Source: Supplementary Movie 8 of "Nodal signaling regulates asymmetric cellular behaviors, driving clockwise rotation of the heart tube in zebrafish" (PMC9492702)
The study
The authors film living zebrafish embryos while the left and right heart primordia form the heart tube, following individual myocardial cells and overall tissue shape, and test what the left-sided Nodal signal (Southpaw, spaw) does in it.

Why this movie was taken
It is a knockdown experiment in hearts that are kept from fusing. The Tg(myl7:EGFP-CAAX) embryo was co-injected with spaw morpholino, to knock down the Nodal ligand, and s1pr2 morpholino, which prevents the two primordia from fusing (cardia bifida), so that each side develops separately. Membrane-targeted GFP, shown in grey, outlines myocardial cells. Coloured dots appear to mark individually tracked cells; the colour code is not explained. Single panel, volume-rendered confocal stacks (2 µm z-step), anterior to the top. It was filmed ventrally and flipped horizontally, so the embryo's left is on the left. Recording began at 19-20 hpf, one stack every 10 min; the clock (h:min) runs from 00:00 to 08:40. No scale bar is visible.

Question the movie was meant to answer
How do the shape of each primordium and the arrangement and shape of its cells change over time, and how do the two sides compare under these conditions?

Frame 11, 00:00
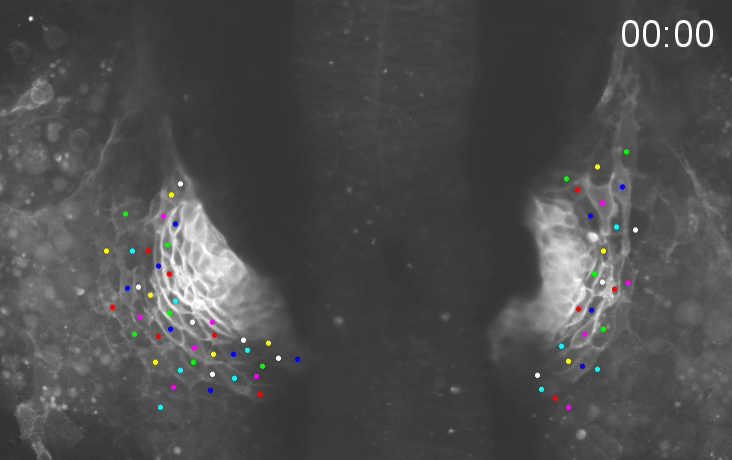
The zebrafish heart begins as two sheets of myocardial precursors in the left and right lateral plate mesoderm. Normally they move to the midline, fuse into a disc with ventricular precursors central and atrial precursors peripheral, and remodel into a tube, while left-sided Spaw/Nodal signalling biases heart position and cell movements. Here s1pr2 knockdown blocks fusion, so each primordium must shape itself without the other, and spaw knockdown should remove the left Nodal cue. The experiment therefore asks what each side can do on its own, and whether left and right still differ.

At the start, the primordia are already separate, flanking the embryonic axis with a wide gap between them. On each side, myl7-driven membrane GFP is strongest in a compact medial mass, probably ventricular precursors, and weaker in the lateral and posterior cells, which are probably atrial and younger in differentiation, although overlapping membranes also brighten thick tissue. Cells bordering the mass are elongated and lie along its curved edge, whereas the left side's outermost cells form a looser net. Neither side is a tube yet. The left looks broader and carries more tracked cells, but tilt and tracking choices could contribute, so this is only a baseline.

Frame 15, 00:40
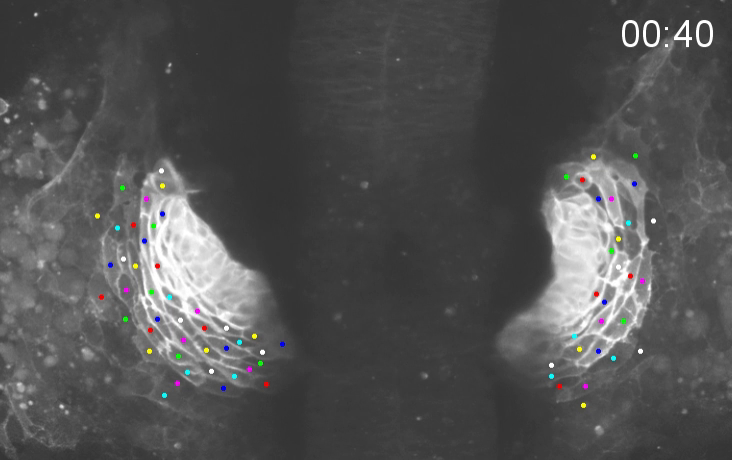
Both unfused primordia are becoming more clearly defined epithelial sheets, though neither is yet a tube. Lateral and posterior cell outlines brighten on both sides, consistent with rising myl7 expression as these later cells differentiate; thickening or better focus could add to this. Two cells are newly tracked at the right posterior edge, perhaps because their membranes have become detectable.

The right primordium is compacting along its length. Its anterior cells initially trail into a strand, then gather into a rounded cap, while posterior cells shift anteriorly, giving it a continuous curved lateral rim. Fine protrusions along that rim suggest active, probably exploratory edges. On the left, elongated cells stay stacked around the medial mass, and the outermost cells move anteriorly farther than those beside the mass, so the tissue is deforming as well as drifting.

Both sides shift slightly laterally rather than toward each other, as expected if the fusion block holds. The interval is too short to judge left–right differences.

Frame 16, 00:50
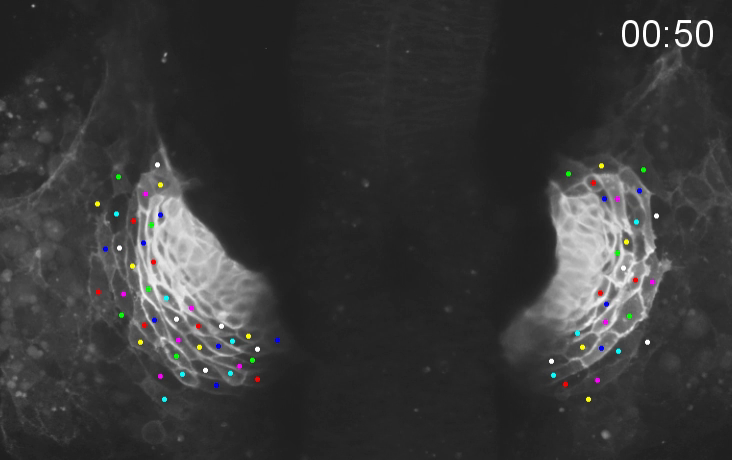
Both primordia keep deforming without a partner, and their peripheral cells now move in different patterns. On the right, the anterior-cap cells move posteriorly and laterally while posterolateral cells move anteriorly and laterally, so the sheet continues to shorten along the body axis and bows outward. On the left, the outermost anterolateral cells move clearly anteriorly while cells beside the medial mass hardly shift, and posterior cells slide laterally. The outer layer is therefore shearing past the inner one, partly circulating around the mass.

These differing movements within one primordium argue against simple embryo drift, and probably reflect active migration plus tension carried through cell junctions. The left anterior tip draws out into a thin anterior process, and one right lateral-rim cell extends a tufted protrusion, so the edges remain exploratory. The primordia still do not approach each other. Ten minutes cannot establish a lasting left–right difference. Overall dimming includes the background, so it does not indicate falling myl7 expression.

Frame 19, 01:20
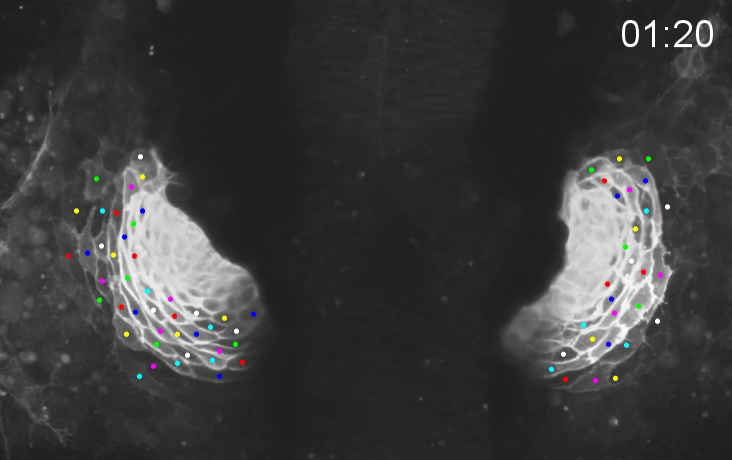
Both primordia are rounding up as separate epithelia, and both move away from the midline, so fusion remains blocked. The left shifts about twice as far; their opposite directions argue against simple embryo drift, though tilt could contribute.

On the left, the outer cells circulate unevenly. The anterior-outermost cells no longer advance, and some slip slightly posteriorly, while cells behind them move anteriorly and laterally. One outermost mid-lateral cell advances more than twice as far as its neighbours, so individual edge cells still migrate past the sheet as the lateral flank shortens along the body axis. At the posterior rim, the medial end is drawn laterally and anteriorly, crowding its neighbours. Short spiky protrusions and gaps among the outer cells suggest loosely joined, motile cells; the thin anterior process shortens and small protrusions now fringe the tip.

On the right, the anteromedial rim swings laterally, rounding that end, and one posterior rim cell passes its tracked neighbour, suggesting local rearrangement. Both sides compact, probably through combined migration and junctional tension, but neither forms a visible tube.

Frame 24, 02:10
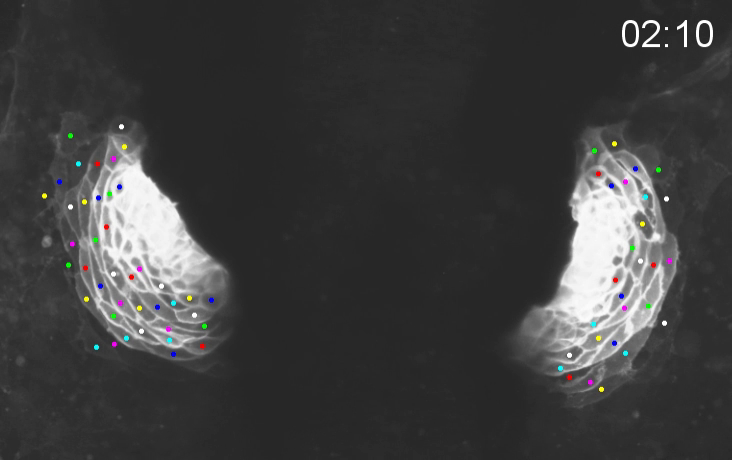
Both hearts continue to shape themselves separately, but they now behave differently: the left primordium turns while the right lengthens. On the left, posterior-rim cells move mainly laterally while anterolateral cells advance strongly anteriorly, so the outer cells sweep around the medial mass. One outermost cell overtakes two neighbours, showing real rearrangement, and the loose lateral net now looks like a more continuous sheet, probably as junctions mature.

The right shifts little overall. Its anteromedial rim extends anteriorly, a posterior-rim cell slips posteriorly and inner cells edge laterally, so its earlier compaction was not sustained.

The gap between the primordia widens, so fusion remains blocked. Surrounding tissue on the left also moves outward, so drift or tilt may exaggerate that side's displacement, though not its neighbour exchange. The asymmetry cannot yet be assigned to residual Nodal or other laterality cues. The masses brighten abruptly in a single frame at 01:40, together with a step in the background level, so this is altered display contrast rather than a myl7 surge.

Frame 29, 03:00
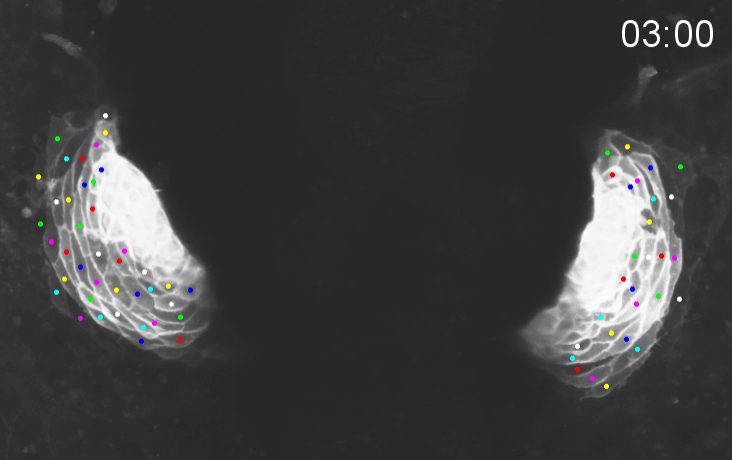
Both unfused primordia now send peripheral cells anteriorly around the medial mass, in mirror-image directions, which softens the earlier contrast between a turning left and a lengthening right. On the left, the whole sheet moves anterolaterally, but two outermost cells travel about two to three times as far as the inner cells. One overtakes its neighbour mainly in the first 20 minutes, while the other advances steadily from the posterior rim. This is probably migration of loosely attached edge cells along the more cohesive sheet. Nearby tissue moves the same way, so drift contributes, but these cells outpace it.

On the right, the sheet shifts laterally and shortens slightly along the body axis, and one posterolateral edge cell moves anteriorly well beyond its neighbours. The left still moves more, but without controls this cannot be assigned to residual Nodal.

The masses look more uniform, perhaps from thickening or folding, though saturation hides cell outlines. Neither side is visibly a tube.

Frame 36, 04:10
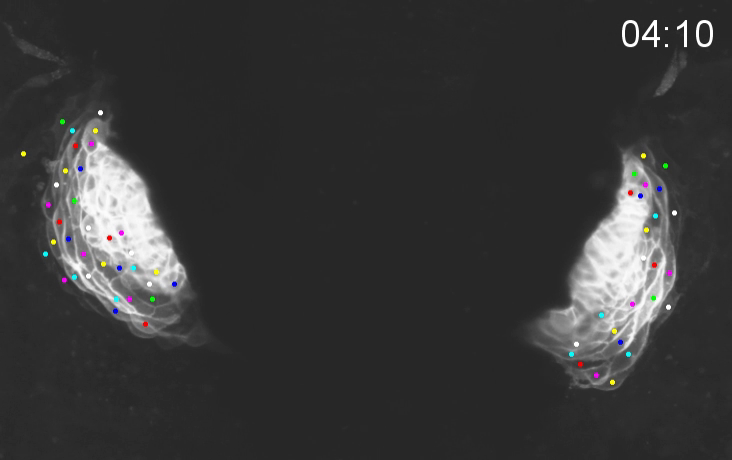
Both unfused primordia now converge, and to the same degree: between 03:00 and 04:10 the area enclosed by cells tracked throughout falls by about a quarter on each side. Each broad sheet narrows into a thicker, steeper structure, probably the start of folding toward a tube, though no lumen is visible. On both sides the lateral cells stack into a tighter band against the medial mass. Several tracked cells along its border lose their markers, as expected if the mass rolls over them, although tracking may simply have stopped.

The sides get there differently. Left lateral cells steadily advance anteriorly, about twice as far as inner cells, while the anterior tip hardly moves, crowding that end. On the right, anteromedial cells move posterolaterally and the outer rim edges medially, so the anterior end tapers. A notch now separates the right mass from a fainter posteromedial flap, another hint of folding.

Lower display saturation from 03:30 reveals small, packed, polygonal cells in both masses, unlike the elongated peripheral cells; it does not show falling myl7 activity. The equal shrinkage fits lost left-sided Nodal, but the different cell paths cannot be assigned to residual signal here.

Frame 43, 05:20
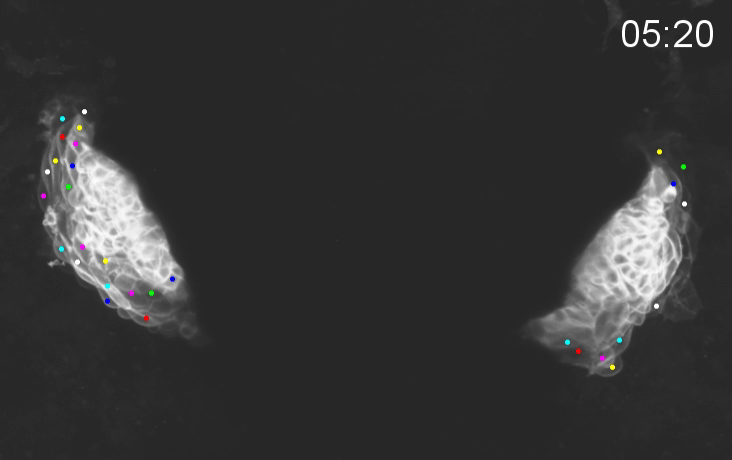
Each primordium is probably rolling up: the compact epithelium of the medial mass advances laterally over its peripheral cells, a step toward a tube. This is clearest on the right, where small polygonal cells now spread almost to the lateral rim, leaving only tight arcs of elongated cells there. Right tracks are lost from the inner band outward, supporting the rolling-over idea. Left tracks show no such order, and several outermost cells lose their markers with inner ones, so the left evidence rests on tissue shape. Lower display saturation from 04:50 also makes polygons easier to see.

On the right, anterior cells swing laterally while posterior cells move anteriorly and a mid-lateral cell shifts medially, so the tissue shortens, rounds and tilts. On the left, the anterior end also swings laterally and the posterolateral cells advance anteriorly, but a band of elongated cells persists.

The edges change in opposite ways. The left's loose fringe shrinks abruptly between 04:50 and 05:00, leaving rounded bodies at the rim, perhaps retracting or dying cells. One outermost tracked cell lies apart from the left sheet as a spindle before its marker ends; it may have detached. On the right, thin angular cells spread beyond the lateral rim after 04:30, probably exploratory edge cells. The sides remain unfused, and no lumen is visible.

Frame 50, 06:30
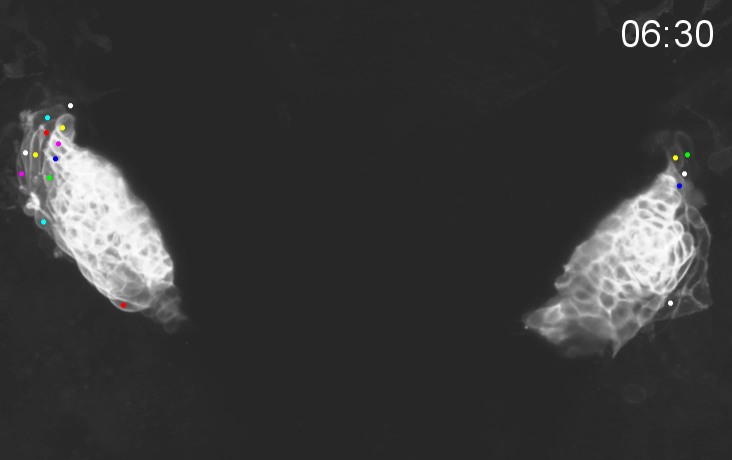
Both unfused primordia continue rolling up independently, and the left has caught up with the right, so the earlier lead of the right was temporary. On the left, polygonal epithelium spreads over the posterolateral rim and the mass becomes a smooth spindle. Tracks there disappear progressively, consistent with rim cells turning under the sheet, though tracking choices still matter. Elongated cells persist mainly beside the anterior end. The outermost ones advance anteriorly while those at the tip mostly shift laterally with the tissue, so the band crowds forward.

On the right, larger polygonal cells become visible across the posterior sheet and flap as the posterior rim draws anteriorly, suggesting tightening or later-differentiating cells gaining myl7 signal. The whole right mass tilts further from the body axis. One anterolateral cell overtakes its neighbour, so local rearrangement continues there.

A thin, branched process on the left edge becomes a round body with a small separate fragment at 06:20 and has largely gone by 06:30, so it either retracted or broke up, whereas the right keeps a loose lateral net. No lumen is resolved, so tube closure remains unproven.

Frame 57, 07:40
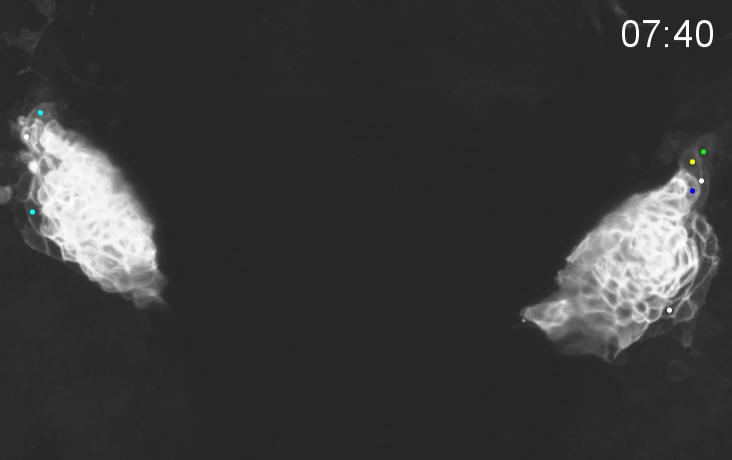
Each unfused primordium continues rolling up, and the left now covers most of its remaining elongated band. Little of that band is lost before 07:00. Then polygonal epithelium closes over it toward the anterior rim, and tracks end first beside the mass and mostly later farther out, although one outermost cell goes early. This partly supports peripheral cells turning beneath the sheet, but tracking choices and saturation may contribute. The outer anterolateral cells first slip posteriorly, then advance anteriorly and exchange lead, so they still rearrange. The posterior rim advances more than the anterior tip, shortening the left along the body axis.

A thin, angular fringe also spreads from the left's mid-lateral rim after 07:00, so the fringe loss noted earlier was not permanent; edge cells probably re-extend and explore.

On the right, the anterior cells shift laterally together while the posterolateral tracked cell moves slightly posteriorly, so that end tilts outward. Its angular lateral net draws in, and the posteromedial flap persists. The two sides now differ in shape, but neither reveals a lumen.

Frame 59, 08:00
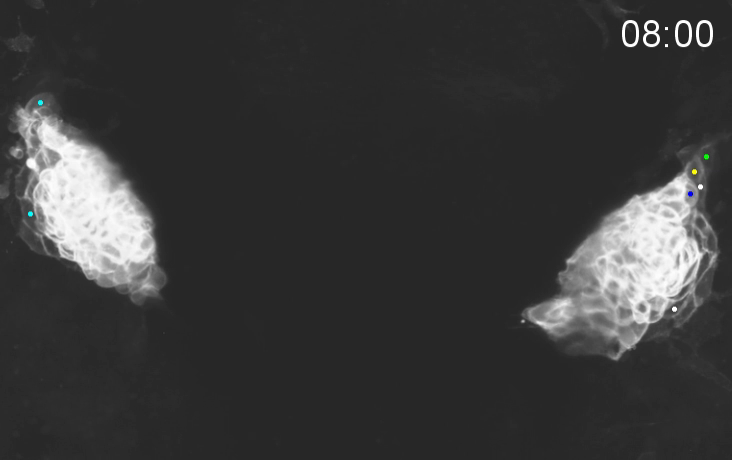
Both unfused primordia now hold nearly the same overall shape, so folding has slowed at tissue level while their edge cells keep moving. On the left, the compact epithelium hardly shifts, but the anteriormost tracked cell moves anteriorly away from it. The tracked mid-lateral cell stays almost in place, so this is local migration rather than drift of the whole primordium. A neighbouring anterolateral cell loses its marker by 07:50; it may have turned beneath the sheet, but tracking may simply have ended.

Rounded bodies swell beside the left anterior rim at 07:50 and are smaller by 08:00, suggesting blebbing or detached cells. A very bright compact body persists nearby, possibly a dying cell. Rounded cells also bulge more clearly at the posterior end.

On the right, the anterior tracked cells move the opposite way: the outer ones slide posteriorly toward the mass and crowd together, while the posterolateral tracked cell moves laterally. This again suits tightening around the folded tissue, but no lumen is resolved.

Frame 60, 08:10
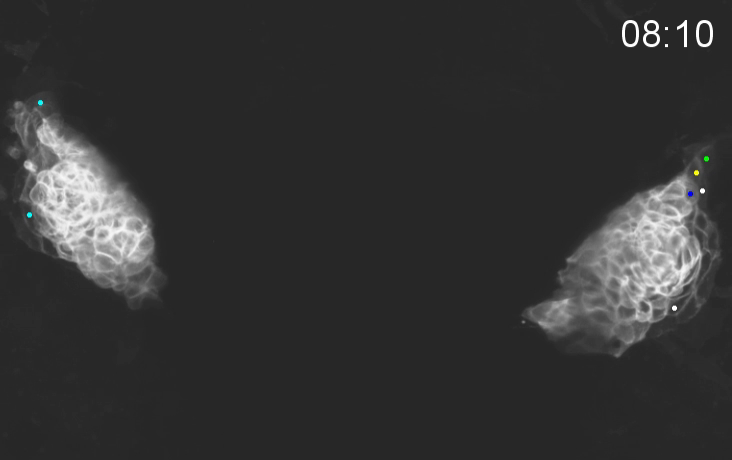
Both unfused primordia keep almost the same overall shape, so the slowdown in folding continues. On the left, the anteriormost tracked cell stops advancing and the mid-lateral cell barely moves. On the right, the anterior tracked cells shift by far less than a cell length, too little to show whether edge cells are still slipping along the more cohesive sheet.

Lower display saturation, rather than falling myl7 activity, now exposes how each side is built. On the right, elongated cells still curve in tight arcs along the lateral rim, where they were already visible at 05:20, beside crowded central outlines that saturation had hidden and larger polygons medially and posteriorly. The elongated band was therefore narrowed to the rim rather than lost. On the left, crowded cells fill the lateral part, with larger, rounder cells posteriorly. These differences may reflect cell shape or stage of differentiation, but overlapping folded layers could also make cells look crowded.

The arcs fit a rim curling inward, but neither side shows a resolved lumen.

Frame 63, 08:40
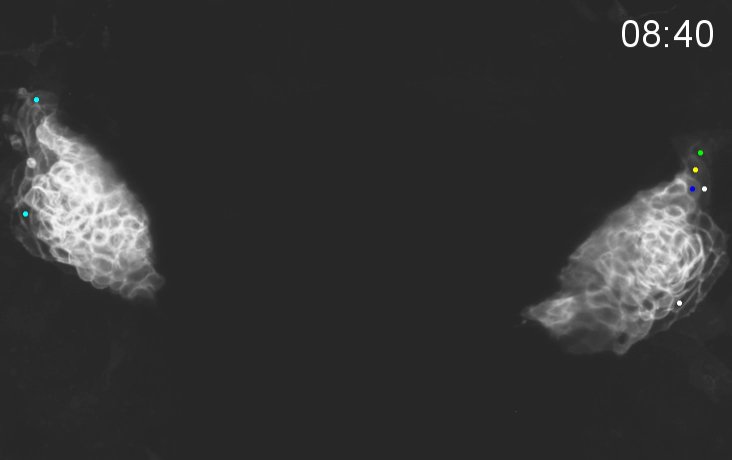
Both primordia end as separate, compact, obliquely set epithelia with a narrow anterolateral end, still adjusting at their edges. The left shifts slightly laterally as a whole, tracked outer cells included, without clear further shortening, so its folding stays nearly arrested. Its rounded posterior cells keep a scalloped rim, and a bright round body persists beside the lateral rim, perhaps a dying cell.

On the right, the outermost anterior cells, which had earlier slid toward the mass, now move anteriorly, mostly by 08:30, so that slide was not sustained tightening. The posterolateral tracked cell advances steadily anterolaterally, about half of it with the tissue, and thin, elongated outlines loop farther out along the lateral rim, suggesting peripheral cells moving or stretching around the mass.

Each side has therefore compacted and apparently folded without its partner, in roughly mirror-image orientation, tilted about 35° from the body axis on the left and 45° on the right, although the posteromedial flap remains conspicuous only on the right. This fits reduced Nodal asymmetry, but needs comparison with unfused hearts retaining spaw. No lumen is resolved.

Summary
Heart precursors normally meet at the midline and build one tube. With s1pr2 and spaw knocked down, each primordium shapes itself alone. At 00:00 both were open sheets: a compact medial mass, probably ventricular, bordered by elongated peripheral cells, probably atrial. By 01:20 each had rounded into a crescent, and both had moved away from the midline. Outer cells, loosely attached at the left edge, migrated anteriorly around the mass, sometimes overtaking neighbours, most strongly on the left (01:20–04:10). Between 03:00 and 04:10 both sheets converged equally, the area enclosed by tracked cells falling by about a quarter on each side. The compact epithelium then spread laterally over the elongated band, sooner on the right (by 05:20) than on the left (06:30–07:40). Right tracks ended from the inner band outward, as expected if the sheet rolled over its rim; left tracks showed no such overall order. From 07:40 to 08:40 overall shape changed little while edge cells kept moving. Both sides ended as compact, oblique masses, with no resolved lumen.

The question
Largely answered up to 04:10. Each primordium changes from an open sheet (00:00) to a crescent (01:20), a narrower, steeper structure (04:10) and a compact, apparently folded epithelium (07:40, 08:40). The elongated peripheral cells become a crowded band, then are largely covered by small polygonal cells, leaving arcs at the right rim. The sides converge alike: by 04:10 the long-axis spread of tracked cells is 0.96 of its starting value on the left and 0.91 on the right. In the paper's s1pr2-only movie it is 0.60 on the left and 0.92 on the right, so what is missing here is the strong left convergence, as expected if Spaw drives it. In fused hearts too, spaw contributes to cardiomyocyte migration (PMC8230053). The sides are still not identical: the left moves about three times as far, partly with surrounding tissue, folds later and lacks the right's posteromedial flap. The comparison is one embryo each, filmed from opposite faces and measured in projection, and few tracks remain by 07:40.

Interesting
1. Each primordium apparently folds without its partner (04:10–07:40), so fusion may not be needed to start rolling. In the s1pr2-only embryo, filmed dorsally, most tracked peripheral cells stay visible to the end, so here, filmed ventrally, they may be hidden beneath the mass. I am moderately sure of folding, but unsure of a tube. Optical cross-sections with an apical marker and an endocardial reporter would reveal any lumen, and photoconverted rim cells would show whether they turn underneath.

2. Elongated peripheral cells curve along the rim, beside polygonal cells in the mass. The paper's uninjected heart has elongated peripheral cells too, so the knockdowns do not create them. Their shape may reflect tension around the mass, or atrial rather than ventricular identity; the cause is a guess. Laser cuts along and across the rim would test tension, and amhc/vmhc labelling would test identity.

3. The left fringe shrinks abruptly (04:50–05:00), leaving rounded bodies, just as thin angular cells spread from the right rim, and it partly re-extends after 07:00. This may combine retraction, exploration and some cell death. I am fairly sure of the shrinkage, but not of death. Mosaic labelling with a live caspase reporter, including uninjected embryos to check morpholino toxicity, would separate these.

